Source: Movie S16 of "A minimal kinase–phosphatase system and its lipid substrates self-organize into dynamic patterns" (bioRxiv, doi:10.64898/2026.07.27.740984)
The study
The authors put two purified Legionella proteins, the PI 3-kinase MavQ and the PI 3-phosphatase SidP, on artificial membranes containing phosphatidylinositol (PI), and ask how the proteins and lipids behave when ATP is supplied. MavQ converts PI to PI3P; SidP converts it back. There are no cells.

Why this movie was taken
It follows the lipid substrate alongside MavQ at low PI content (1% total PI; a companion movie uses 5%). The membrane is a flat supported lipid bilayer on glass (99% DOPC, 0.9% PI, 0.1% TopFluor TMR PI), under buffer with 20 nM MavQ (25% mEGFP-tagged) and 2 µM SidP (not labelled). ATP was added just before imaging. Left panel, orange: MavQ. Right panel, blue: TMR PI, labelled on its fatty-acid tail; it can still be phosphorylated, so it reports PI and PI3P together. Spinning disk confocal; printed clock 0 to 180 min, 91 frames, so about 2 min apart. Scale bar 50 µm.

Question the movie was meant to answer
How are MavQ and the labelled PI distributed over the membrane through time, and is there any relation between the two?

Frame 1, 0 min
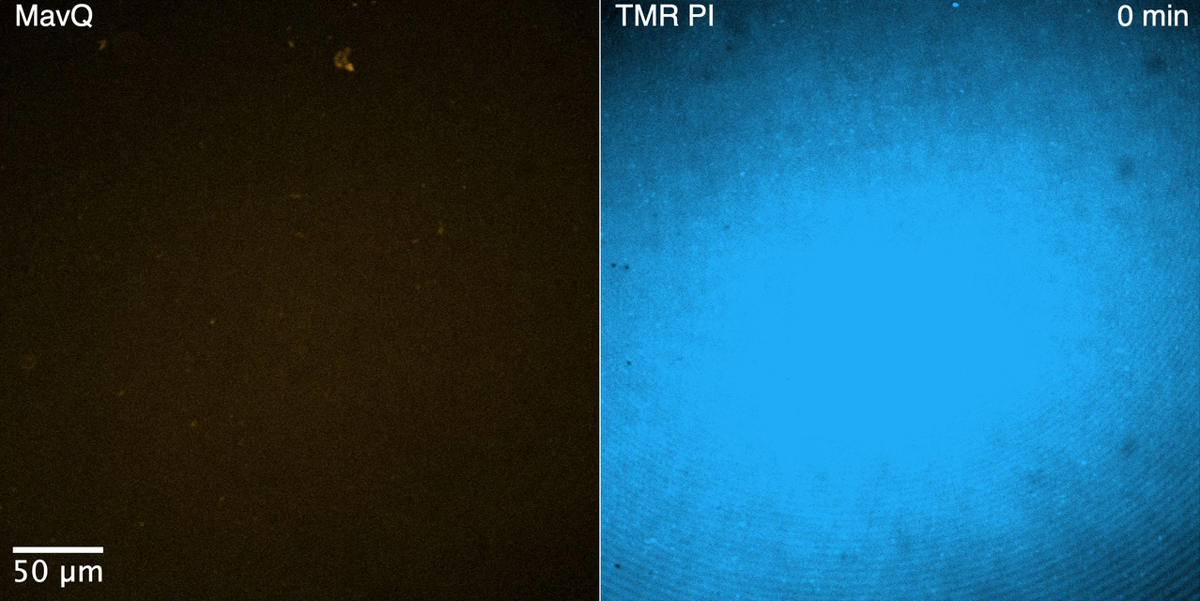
This is a minimal two-enzyme circuit on a flat, fluid bilayer. MavQ uses ATP to phosphorylate PI to PI3P, and SidP, in hundredfold excess, removes that phosphate. In earlier work, MavQ bound membranes better once PI3P was present, so the kinase helps recruit itself, while SidP supplies the opposing arm by erasing PI3P and was reported to be recruited by MavQ. Such a pair can in principle organise itself into waves or patches. In Legionella infection these effectors act on host membranes. With only 1% PI, the experiment asks whether MavQ can still organise, and whether the lipid, normally free to diffuse, redistributes with it. Because TMR PI keeps its tail label when phosphorylated, it reports where PI plus PI3P sits, not conversion between them.

The system is still unpatterned. MavQ gives a faint, nearly even signal, so most is probably in solution or only sparsely bound; the scattered specks and one larger clump are probably protein or lipid aggregates. TMR PI covers the whole field, as expected for a continuous bilayer, with a few small dark spots that may be defects. Its bright centre fits uneven illumination and is saturated, so modest lipid changes there could be hidden. No relation between MavQ and lipid is visible yet.

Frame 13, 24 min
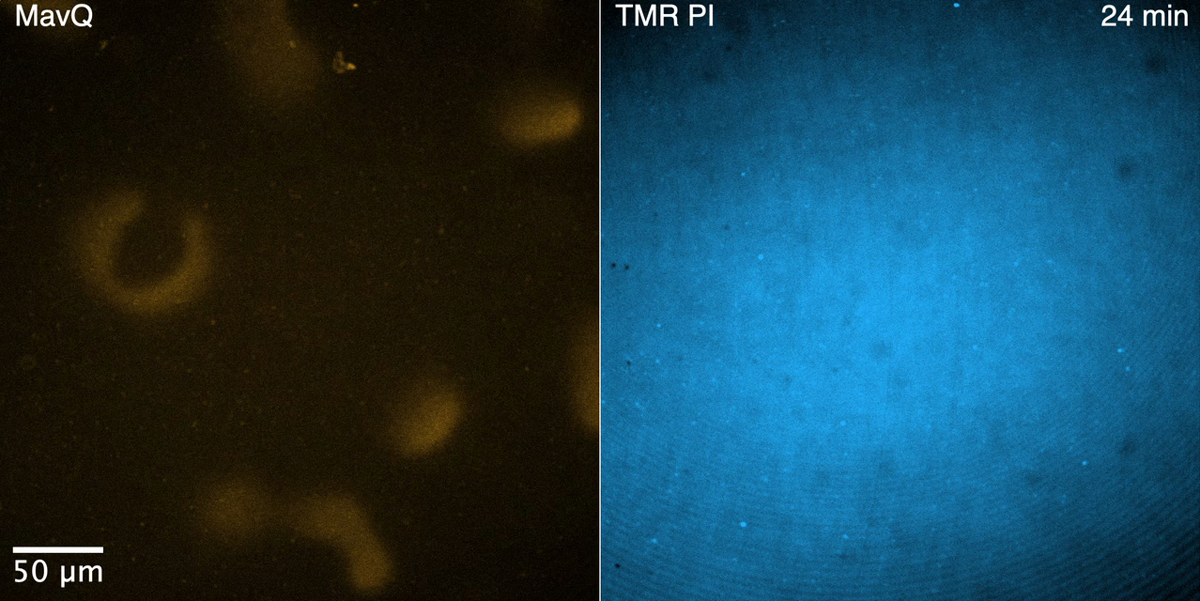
After a lag of at least 12 minutes, MavQ has broken its uniform distribution and now assembles on the membrane as travelling patterns. A faint patch appears by 16 min. At 18 min MavQ binds weakly over broad domains, including a hazy arc well over 100 µm across, but these are gone 2 minutes later, leaving a few compact rounded patches. This first broad recruitment was therefore reversible, probably because SidP erased its PI3P. One rounded patch at 22 min has opened by 24 min into a ring about 75 µm across, beside broad crescents. The lag followed by rapid spread fits PI3P-dependent self-recruitment crossing a threshold. The ring's cleared core shows MavQ leaving behind an advancing front, probably because SidP removes PI3P there.

TMR PI shows no matching ring or crescent. Its overall signal fell mostly in the first 8 min, before any pattern, so bleaching or focus settling is likelier than lipid redistribution. With the saturation mostly gone, the lipid is at most about 3% brighter under the densest patch well inside the field and about 1% under the ring, close to the noise. MavQ can thus pattern at 1% PI before total PI is clearly sorted.

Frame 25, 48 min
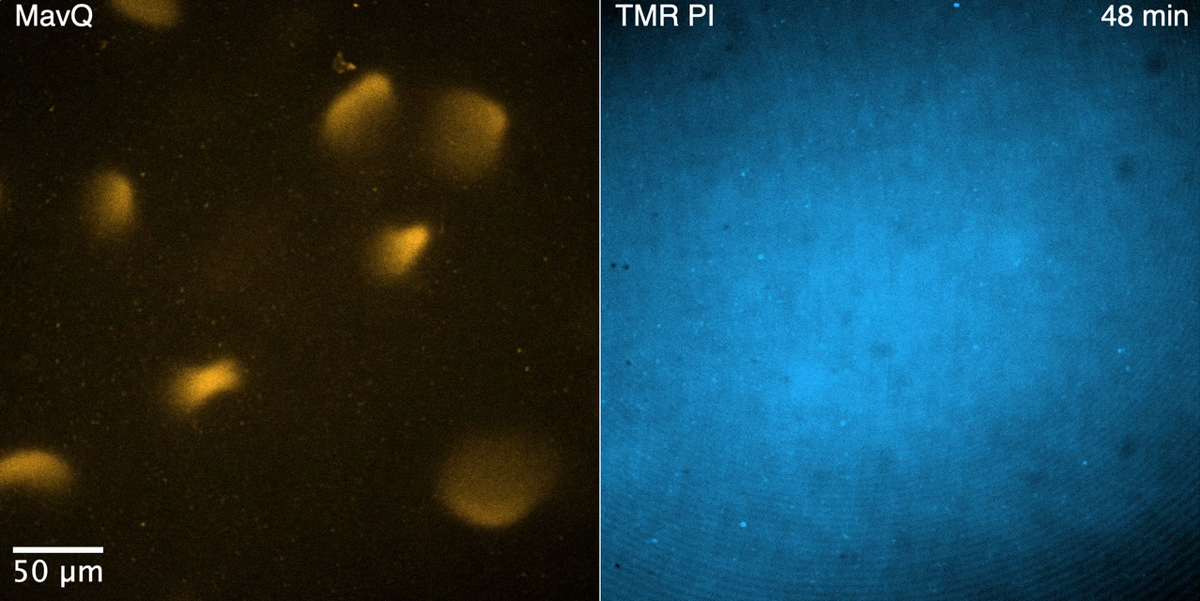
MavQ has moved from broad, dim rings and crescents into compact, polarised travelling patches, so recruitment is becoming more local and intense. Many have one sharp, dense edge and a diffuse opposite side, and those that can be followed move toward the diffuse side at about 8 µm/min. The sharp edge is therefore the rear: PI3P probably spreads ahead and recruits MavQ gradually, while SidP probably wins at the back, where MavQ detaches abruptly. Patches change shape substantially within 4 minutes, passing through bent and small round forms, so many identities are lost. By 48 min the two most compact patches are also the brightest.

TMR PI now shows a real relation. It has brightened under MavQ patches since about 26 min, and by 48 min is roughly 4-7% brighter beneath every well-imaged patch, including the larger, dimmer one. Phosphorylation alone would not raise this signal, so MavQ is probably gathering PI and PI3P or slowing their diffusion. mEGFP bleed-through is an unlikely cause, because in a companion movie at 1% PI the same dye on a non-substrate lipid, phosphatidylcholine, dims slightly under MavQ.

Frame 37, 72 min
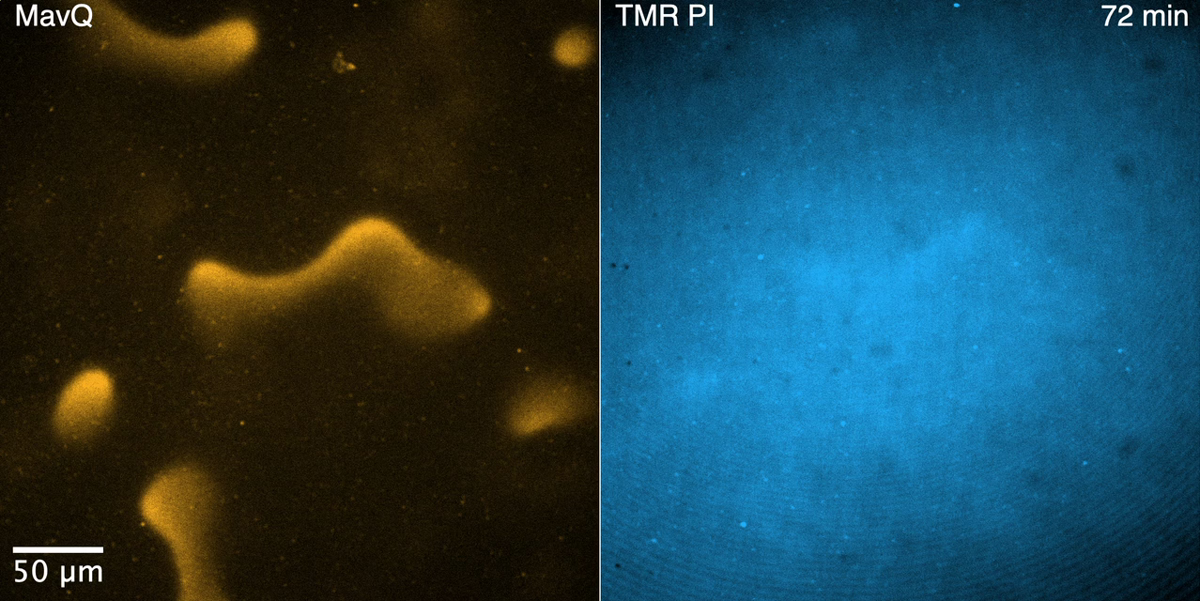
MavQ has gone from isolated comets to sustained travelling waves that still lead with their diffuse side. One comet can be followed probably throughout, moving at up to about 10 µm/min. A curved band that took shape by 60 min likewise advances diffuse side first. By 72 min it spans about 165 µm, probably lengthened by fusing with a neighbouring patch and growing into the weak MavQ signal beside it. MavQ therefore seems to build up gradually as PI3P spreads ahead, peak at the back, then detach abruptly, probably where recruited SidP finally outpaces it. MinD in Min protein waves has a similar gradual rise and sharp drop, the drop following build-up of its antagonist MinE (PMC3854456).

TMR PI follows the whole band and every comet, most strongly at the dense crest. It also trails MavQ: membrane that a dense patch has just left stays about 2.5% brighter 2 minutes later, while membrane about to be covered shows no excess. Bleed-through would copy MavQ instantly, so the delay supports PI and PI3P gathering as the wave passes, then dispersing by diffusion.

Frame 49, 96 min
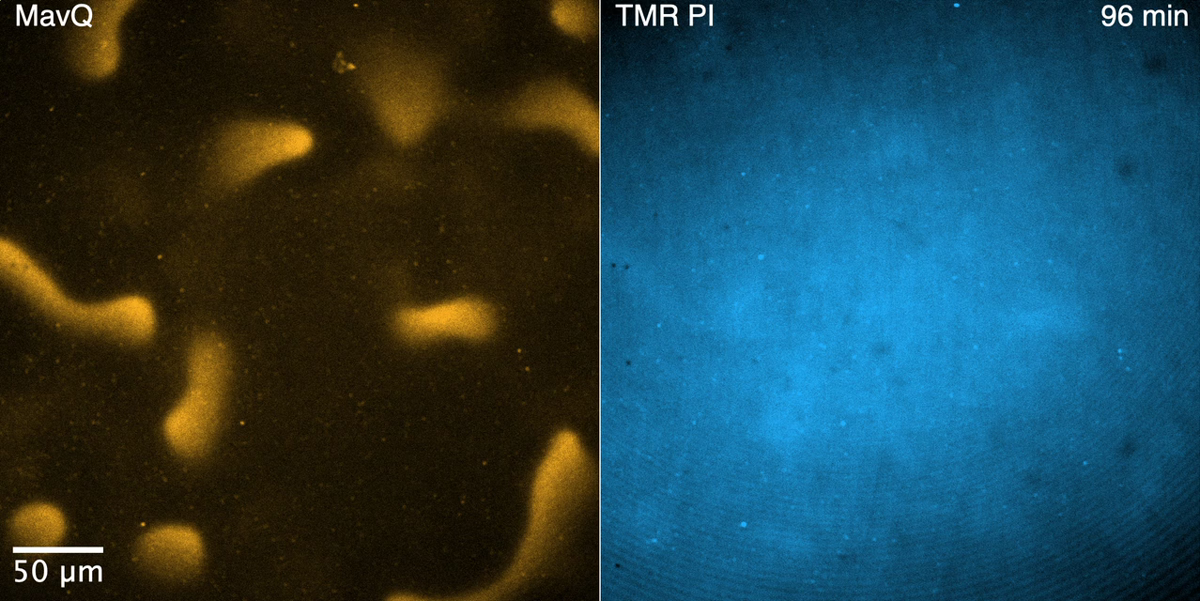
MavQ keeps its travelling waves going, but long bands now break up and reseed, so the membrane carries more, smaller comets. The 72 min band advances at roughly 8 µm/min, bows into a wide arc by 84 min, then breaks by 86 min: its right-hand part travels on toward the lower right, and a compact patch near its former left end is probably a fragment. The upper-left band sprouts a broad, dim extension that separates by about 84 min, while another dim patch hollows into a crescent, then condenses into a comet. Membrane crossed earlier hosts MavQ again within about 20 min, so it recovers, probably once SidP has regenerated PI and lost its local hold. Comets still lead with their diffuse side.

TMR PI brightens beneath bands and comets alike, by about 4-7% under the interior ones at 96 min, and again lags, staying raised by about 2.5% where MavQ has just left. Lipid that outlasts MavQ points to gathering of PI plus PI3P rather than bleed-through, and its loss within a few minutes shows that the gathering is transient.

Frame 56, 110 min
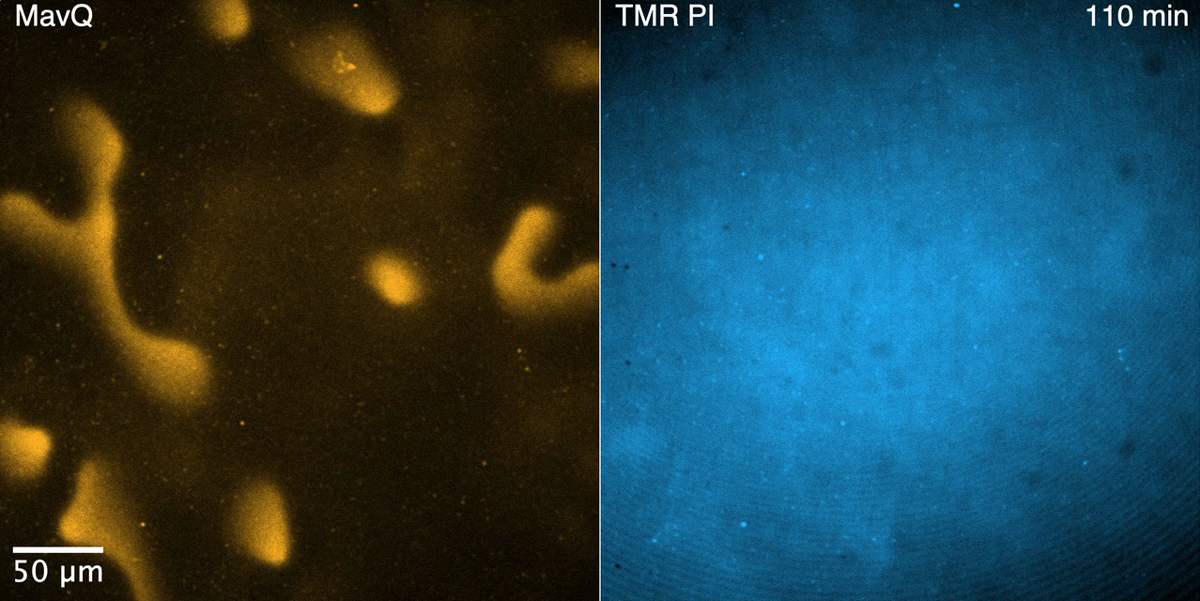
MavQ is now remodelling its waves by branching, fusion and collapse, and whether a patch keeps a diffuse front seems to decide its fate. The upper-left comet spreads along its dim side, forks by 104 min, and by 110 min is a three-armed band about 170 µm long. Its stem moves at about 5 µm/min, sharp rear trailing, while weak MavQ signal appears beyond its lower tip before that stretch fills in, fitting self-recruitment as PI3P spreads ahead. Two other patches, in contrast, become compact and shrink to spots while still dense; both are gone by 110 min. SidP probably closed in once they stopped seeding fresh membrane. Meanwhile a dim patch forms de novo near the centre, then condenses and brightens, and two right-hand patches join into a hook.

TMR PI brightens under every established patch and outlives the two that vanished. Beneath the right-hand one it is still about 5% brighter while MavQ is a shrinking dot, and where the central one disappeared a faint 2-3% excess remains at 110 min. The lipid gathering is therefore reversible and disperses more slowly than MavQ detaches, which bleed-through could not do.

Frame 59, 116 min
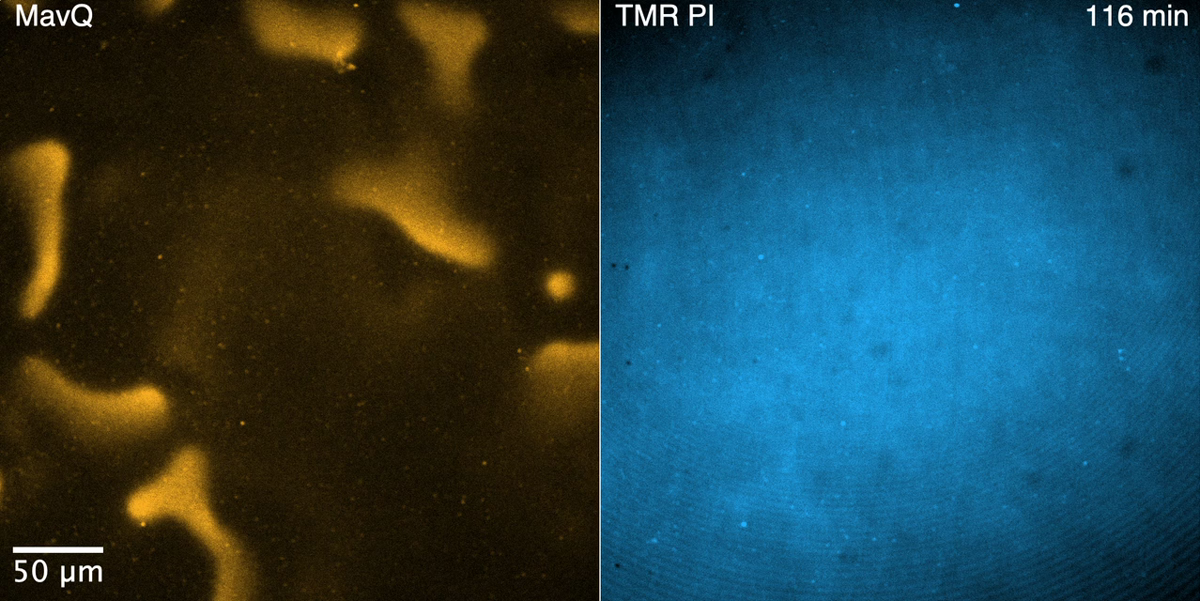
MavQ waves now split and fuse according to where their diffuse fronts point. The three-armed band tears in two: its stem heads left and its lower limb downward, each at about 5 µm/min, and the thin bend between them is lost by 116 min, probably because SidP clears PI3P there faster than sparse MavQ replaces it. At the lower left, two patches with facing fronts meet and bridge by 114 min; the right-hand dense end then disappears within 2 min while the joined middle thickens. The hook also breaks, leaving a small round remnant. Compactness is not itself fatal: the central spot regains a diffuse front and widens to about 90 µm. A new patch condenses near the top.

TMR PI brightens beneath all the established bands and patches, including both dense ends at the lower left, and the right-hand brightening fades with its MavQ. A broad, very dim MavQ haze to the left of centre has no lipid excess yet. The lipid therefore reflects MavQ that has been dense for some minutes, as expected if PI and PI3P collect gradually.

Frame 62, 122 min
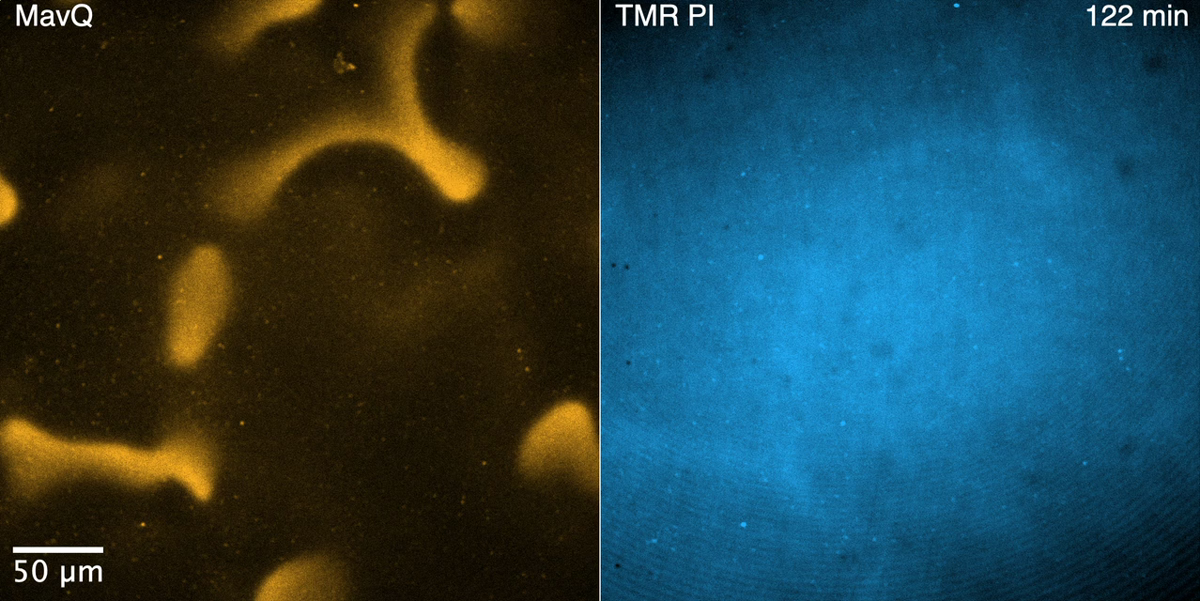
MavQ waves mainly fuse now, where their advancing fronts meet, while a new patch assembles between them. The central comet and the patch above it had facing diffuse sides. A faint bridge joins them by 118 min, and by 122 min they form one three-armed band, probably because PI3P spreading from both fronts recruits MavQ into the gap. At the lower left, the forked patch first tears, then its dense upper piece is overtaken by a band advancing diffuse side first at about 5 µm/min, and they are joined by 120 min. Meanwhile, a dim MavQ haze condenses within about 4 minutes into an oval about 65-70 µm long, fitting self-recruitment crossing threshold locally. The hook's small round remnant, lacking a visible diffuse front, is gone by 118 min.

TMR PI brightens by about 7% along the three-armed band and the joined lower-left band, and by about 5% under the new oval, where the haze showed none at 116 min. Its rise within minutes of MavQ assembly suggests that freshly bound MavQ soon begins to gather PI and PI3P.

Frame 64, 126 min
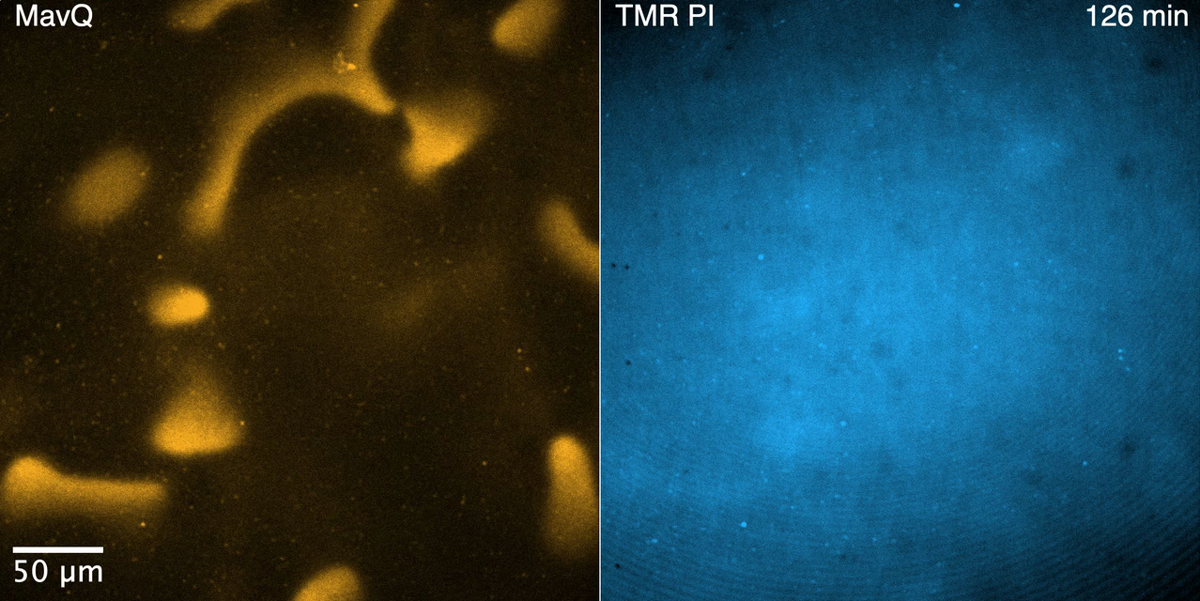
MavQ fusions prove temporary, because joined waves tear where their diffuse fronts point apart. At the lower left, the right-hand piece sends its diffuse side upward while the band beside it travels downward at about 5 µm/min. The link between them thins by 124 min and is gone by 126 min, probably because SidP clears PI3P in the stretched neck. The three-armed band does the same: its arch advances up and left, and its lower-right arm is all but pinched off, with a new diffuse side facing the upper right. The oval shrinks to about half its length within 4 minutes as it brightens, then becomes polarised, with a dense right end and a diffuse left side. SidP may be trimming its margins while MavQ accumulates inside. Another dim patch condenses at the upper left.

TMR PI strengthens under the condensing oval, from about 5% to 7-8%, and lies under both separating pieces and, at about 5%, under the new upper-left patch. Only the faintest MavQ haze near the centre lacks it. The lipid gathering thus scales with MavQ density and follows each patch as it condenses.

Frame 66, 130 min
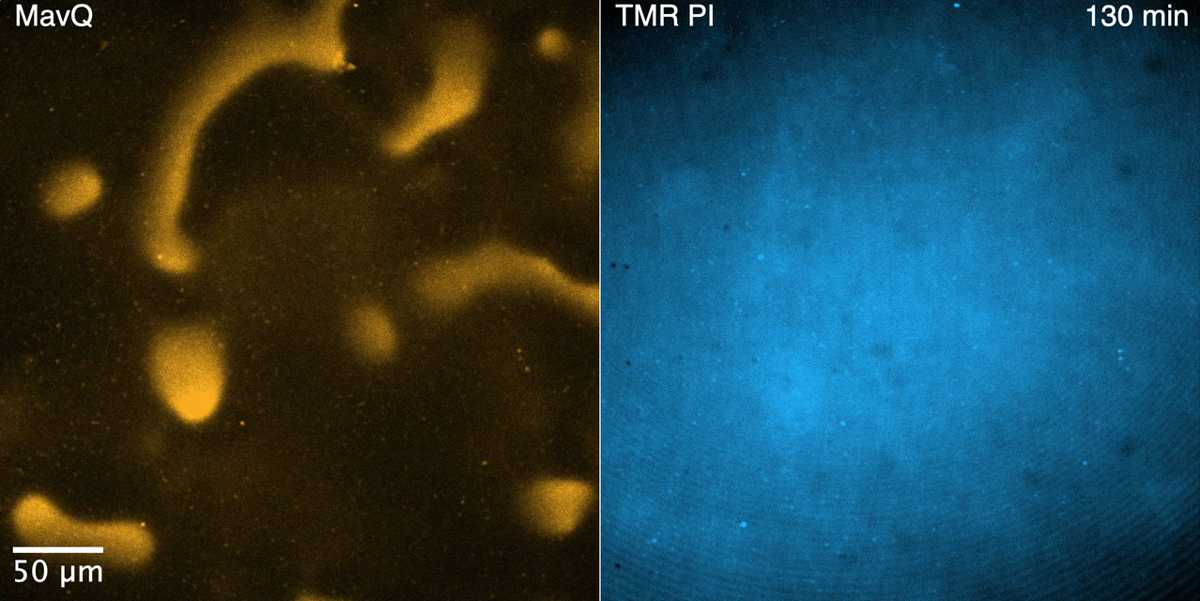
MavQ continues to alternate between nucleation and fusion, and fronts again decide which patches join. The condensed oval shrinks by 128 min and turns its diffuse side toward the arch's lower tip; by 130 min the two have merged into a hooked end, probably as PI3P spreads across the gap. Near the centre, a barely visible MavQ streak condenses into two spots within 2 minutes. One brightens alone, while the other is absorbed into a band from the right edge, so local self-recruitment can feed a passing wave. The three-armed band finishes tearing, and its lower-right piece stretches into a separate band. The top-right patch contracts to a small spot, probably as SidP outpaces its recruitment.

TMR PI brightens beneath all the established patches: along the arch, under the dense lower-left comet, with which it shifts upward at about 4-5 µm/min, and under the condensed upper-left patch. Beneath the newly formed central spot the excess is only about 2-3%, roughly half that of the established comet. Lipid gathering therefore seems to build up after MavQ has assembled.

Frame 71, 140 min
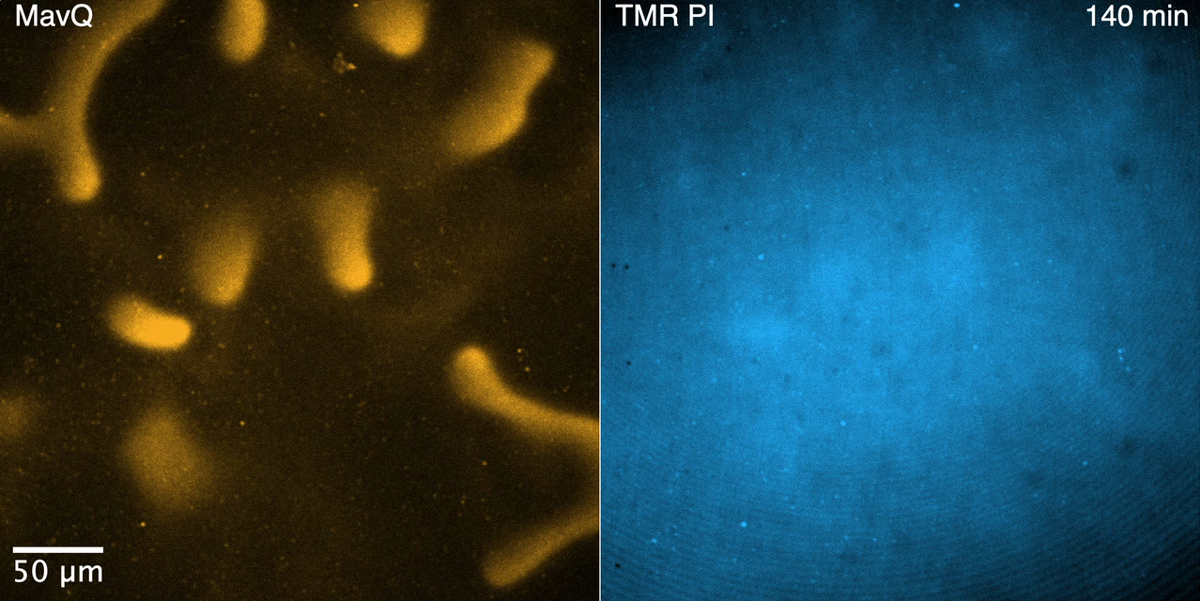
MavQ waves keep renewing themselves, because a shrinking patch can recover if it regains a diffuse front. The small central spot contracts and dims until 136 min, then widens and by 140 min is a comet with a dense rear. PI3P production there probably escaped SidP onto recovered membrane. The upper-left patch does not recover: it shrinks and is gone by 136 min. The band from the right edge pinches in two by 136 min. Its left piece becomes a comet spreading upward, while the rest moves downward at about 6 µm/min. The dense left comet also repolarises, its diffuse side turning from upward to leftward within about 6 minutes, so polarity is not fixed. Below it, a dim patch appears at 138 min and expands, while the arch joins a patch from the left edge.

TMR PI brightens beneath all three central comets, along the arch and along the right-hand band, and has shifted with the dense left comet, where the excess is near 9%. The dim new patch carries only about 3%. The gathering is thus general to MavQ waves, and strongest where MavQ has been dense for longest.

